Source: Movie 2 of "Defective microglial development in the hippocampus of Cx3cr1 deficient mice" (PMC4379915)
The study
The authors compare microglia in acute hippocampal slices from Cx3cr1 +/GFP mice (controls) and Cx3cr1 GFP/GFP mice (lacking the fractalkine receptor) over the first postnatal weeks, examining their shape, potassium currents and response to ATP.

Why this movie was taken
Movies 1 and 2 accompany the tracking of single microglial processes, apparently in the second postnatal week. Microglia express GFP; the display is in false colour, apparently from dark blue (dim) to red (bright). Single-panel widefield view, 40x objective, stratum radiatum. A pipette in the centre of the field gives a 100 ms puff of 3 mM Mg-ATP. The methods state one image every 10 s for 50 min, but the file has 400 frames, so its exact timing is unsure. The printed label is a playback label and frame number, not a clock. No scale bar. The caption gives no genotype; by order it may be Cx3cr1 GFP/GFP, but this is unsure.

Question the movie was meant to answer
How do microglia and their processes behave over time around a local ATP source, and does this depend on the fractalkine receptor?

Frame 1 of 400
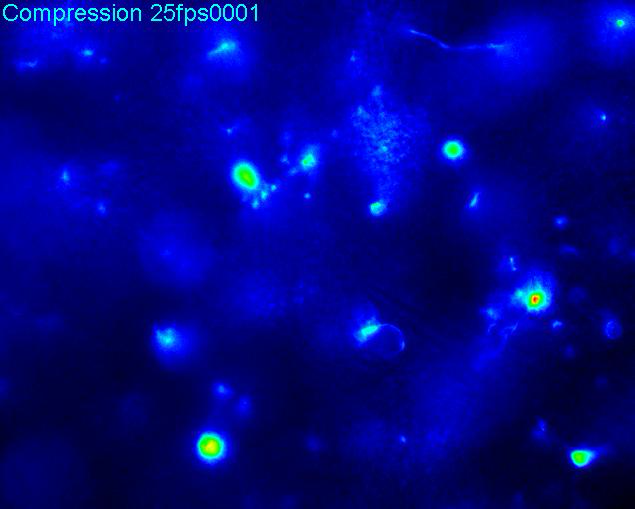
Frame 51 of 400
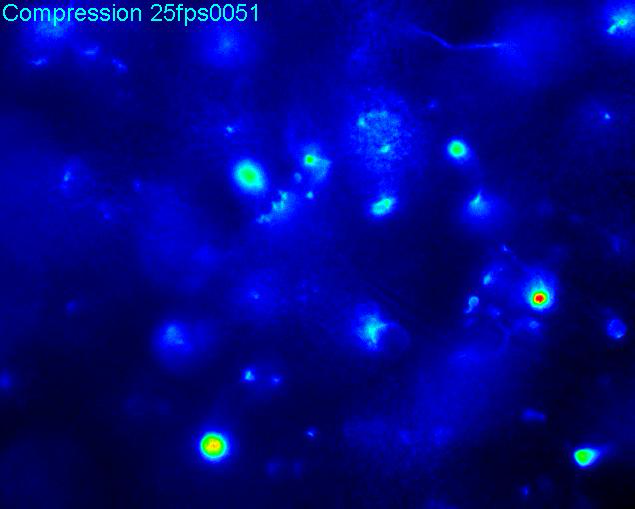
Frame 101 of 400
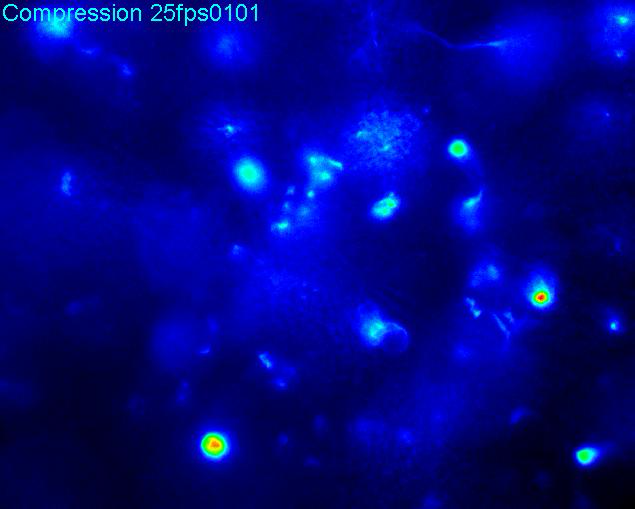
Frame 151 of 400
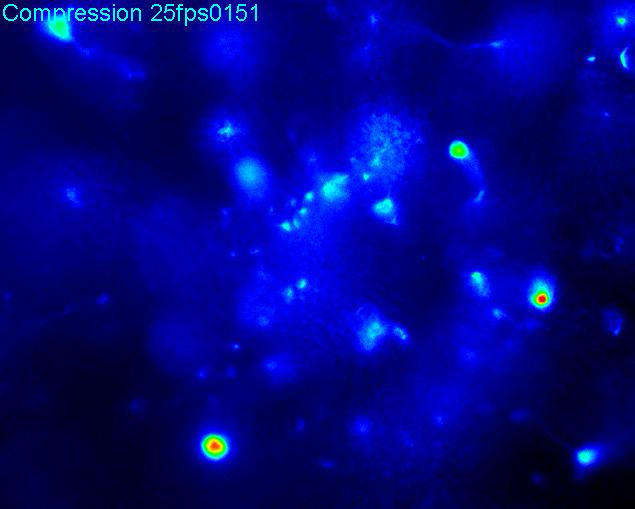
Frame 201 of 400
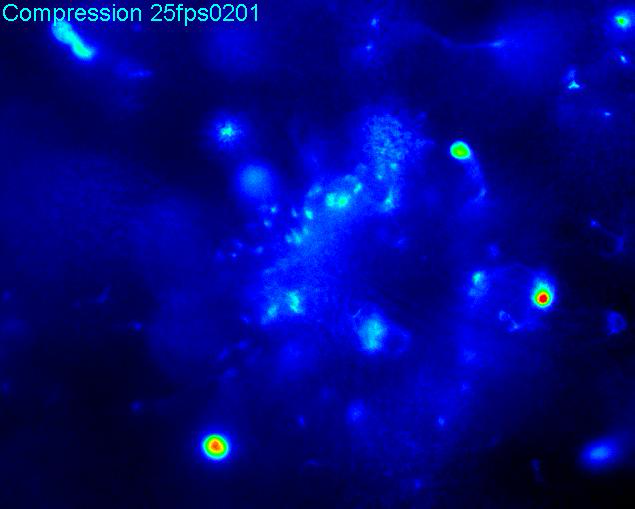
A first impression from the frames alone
Endings nearest the source at the start stay parked for most of the movie, and distant endings later line up at the same radius. Seen: the ending above the centre and the patch below it already lie close to the source at frame 1. Both keep reshaping but make almost no net inward progress for about 340 frames. The left crescent and the late right-hand gatherings then form at about the same distance, so these two early structures become part of the ring. Only near the end does the upper ending push inward. If the hollow core simply reflected slow growth, the closest tips should have entered first. Inference: there may be a stop boundary from the outset, such as the pipette glass, a damaged zone, or a radius where attraction is cancelled (saturated or desensitised receptors, or breakdown to adenosine). This weakens the summary's suggestion that the open ring here only means slower convergence than in movie 1.

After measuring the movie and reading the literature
Nearest microglial endings wait while distant ones arrive
In one film of a brain slice lacking the fractalkine receptor, the two microglial structures that start nearest an ATP pipette hardly approach it for most of the film while distant endings catch up to a loose, off-centre ring, but the film does not show that a fixed stopping line is the cause.

The tests that would settle the cause (depth stacks, transmitted light of the pipette, blockers of ATP breakdown or adenosine receptors, more fields) cannot be run on these files. What follows rests on one film per genotype.

Microglia send processes toward ATP. In the control film they close into a ball; in movie 2 they form an open ring. The first reader saw that an ending above and a patch below the source start close yet hardly approach, and proposed a stop boundary.

The waiting is real for both structures. Fig 3A shows this field and gives the tip, scale and knockout genotype. The upper ending's inner edge stays 20-22 um from the tip for about 280 frames, then moves to about 15 um; the patch stays at 15-16 um to the end. Mean drift of about 2.5 um does not explain this. Left and upper-left fronts meanwhile travel from about 120 px to 50-60 px. The upper ending's late identity is uncertain because the crescent merges with it.

The shared radius is loose. The 25 tracks of Fig 3B, digitised by eye, end at 26 +/- 5 um whatever their start (29-93 um), but at about 24 um on the left/upper side and 30 um elsewhere. In the movie the right side sits near 38 um for most of the time, and the sharpest signal varies by a third or more among sectors. Right-hand tips are still moving inward at the end. Left-hand tips show no clear velocity by then, which fits a stop as well as a pause.

The control is mixed. Of three near structures, one stays put for 80 frames, one creeps inward and then pauses, and one advances; all join the ball, and an open arrangement lasts to about frame 120. Being near without advancing therefore need not mean a permanent barrier, but the two knockout structures were more static than the control's, so a barrier in this slice is not excluded.

I favour slow, poorly directed, uneven convergence caught before completion (about 60%). The authors report low directionality, slow approach within 10 um and failure to reach the tip, and consider that knockout processes may need longer. Off-plane convergence may contribute: the core brightens without fine contrast, unlike the control, though rim halo could do this. The patch that never moves is explained by neither.

The ring and the tracks are in the source figures. The nearest other paper opened, on P2Y13 knockouts, reports late but complete convergence because processes start farther away. What remains new is small: in this film, 2 of 2 near structures wait while distant ones catch up.

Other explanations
1. Depth/projection: the target lies off the focal plane, so the ring is an in-focus section of a converging funnel. For: display level within 30 px of the tip rises 130 to 355 while fine contrast relative to it falls 2.1 to 1.4%; in movie 1 it rises 2.8 to 5-6%; a large out-of-focus body gathers inside the right rim from about frame 270. Against: rim halo and scatter also give blur; no z-stack. About 20% as main cause.
2. True stop radius in the knockout field (damage, receptor saturation/desensitisation, adenosine). For: core almost free of sharp puncta, end radius unrelated to start radius, patch fixed, left rim pause. Against: sector scatter, off-centre ring, upper ending crossing its held radius, right side still moving; none of the mechanisms tested. About 10%.
3. Pipette glass as an obstacle. For: dark streaks run from near the tip to lower right and ends on the right/below side lie farther out, 30 vs 24 um. Against: the control has similar streaks and closes over them. About 8%.
4. Drift or display artefact: drift is small; the uncalibrated colour scale affects intensities more than positions. Under 3%.

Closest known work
PMC4379915 (source, opened): same field and tracks; reports failure to reach the tip, low directionality and slow approach; does not single out waiting near endings.
PMC6916289 (opened, passages; nearest other paper): P2Y13-null microglia converge completely on an ADP pipette but later, at unchanged speed, because processes start farther away. Same: late arrival without slower mean speed. Differs: another gene, adult, complete convergence, 12 um z-projection, sector-averaged front rather than individual near endings.
PMC13476746 (opened, passages): in vivo cortex laser lesion; Cx3cr1-null processes longer and faster, the opposite direction.
PMC7798195 (found, not opened): depolarisation slows chemotaxis of processes.
Searches for a stop radius or adenosine-dependent halt gave no match in titles or abstract openings.
Left as new: only that 2 of 2 near structures here wait while far ones catch up.

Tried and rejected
Automatic centroid of the upper ending: unusable after about frame 200, jumps to the merging crescent; replaced by inner-edge distance, which shares the identity problem. Fixed-threshold sector fronts fail late because blur fills the core. Late-hole minimum hit its window edge, discarded. Blue channel view saturated. A single stop radius about four trial centres: not supported, though the argmax per sector is noisy. Drift and repeated frames as causes: rejected. Core blur as pure off-plane convergence: not separable from rim halo. My first claim that the control 'decides against' a boundary: withdrawn after tracking three near structures; tracker B jumped onto A after frame 101, so only its earlier path is used.

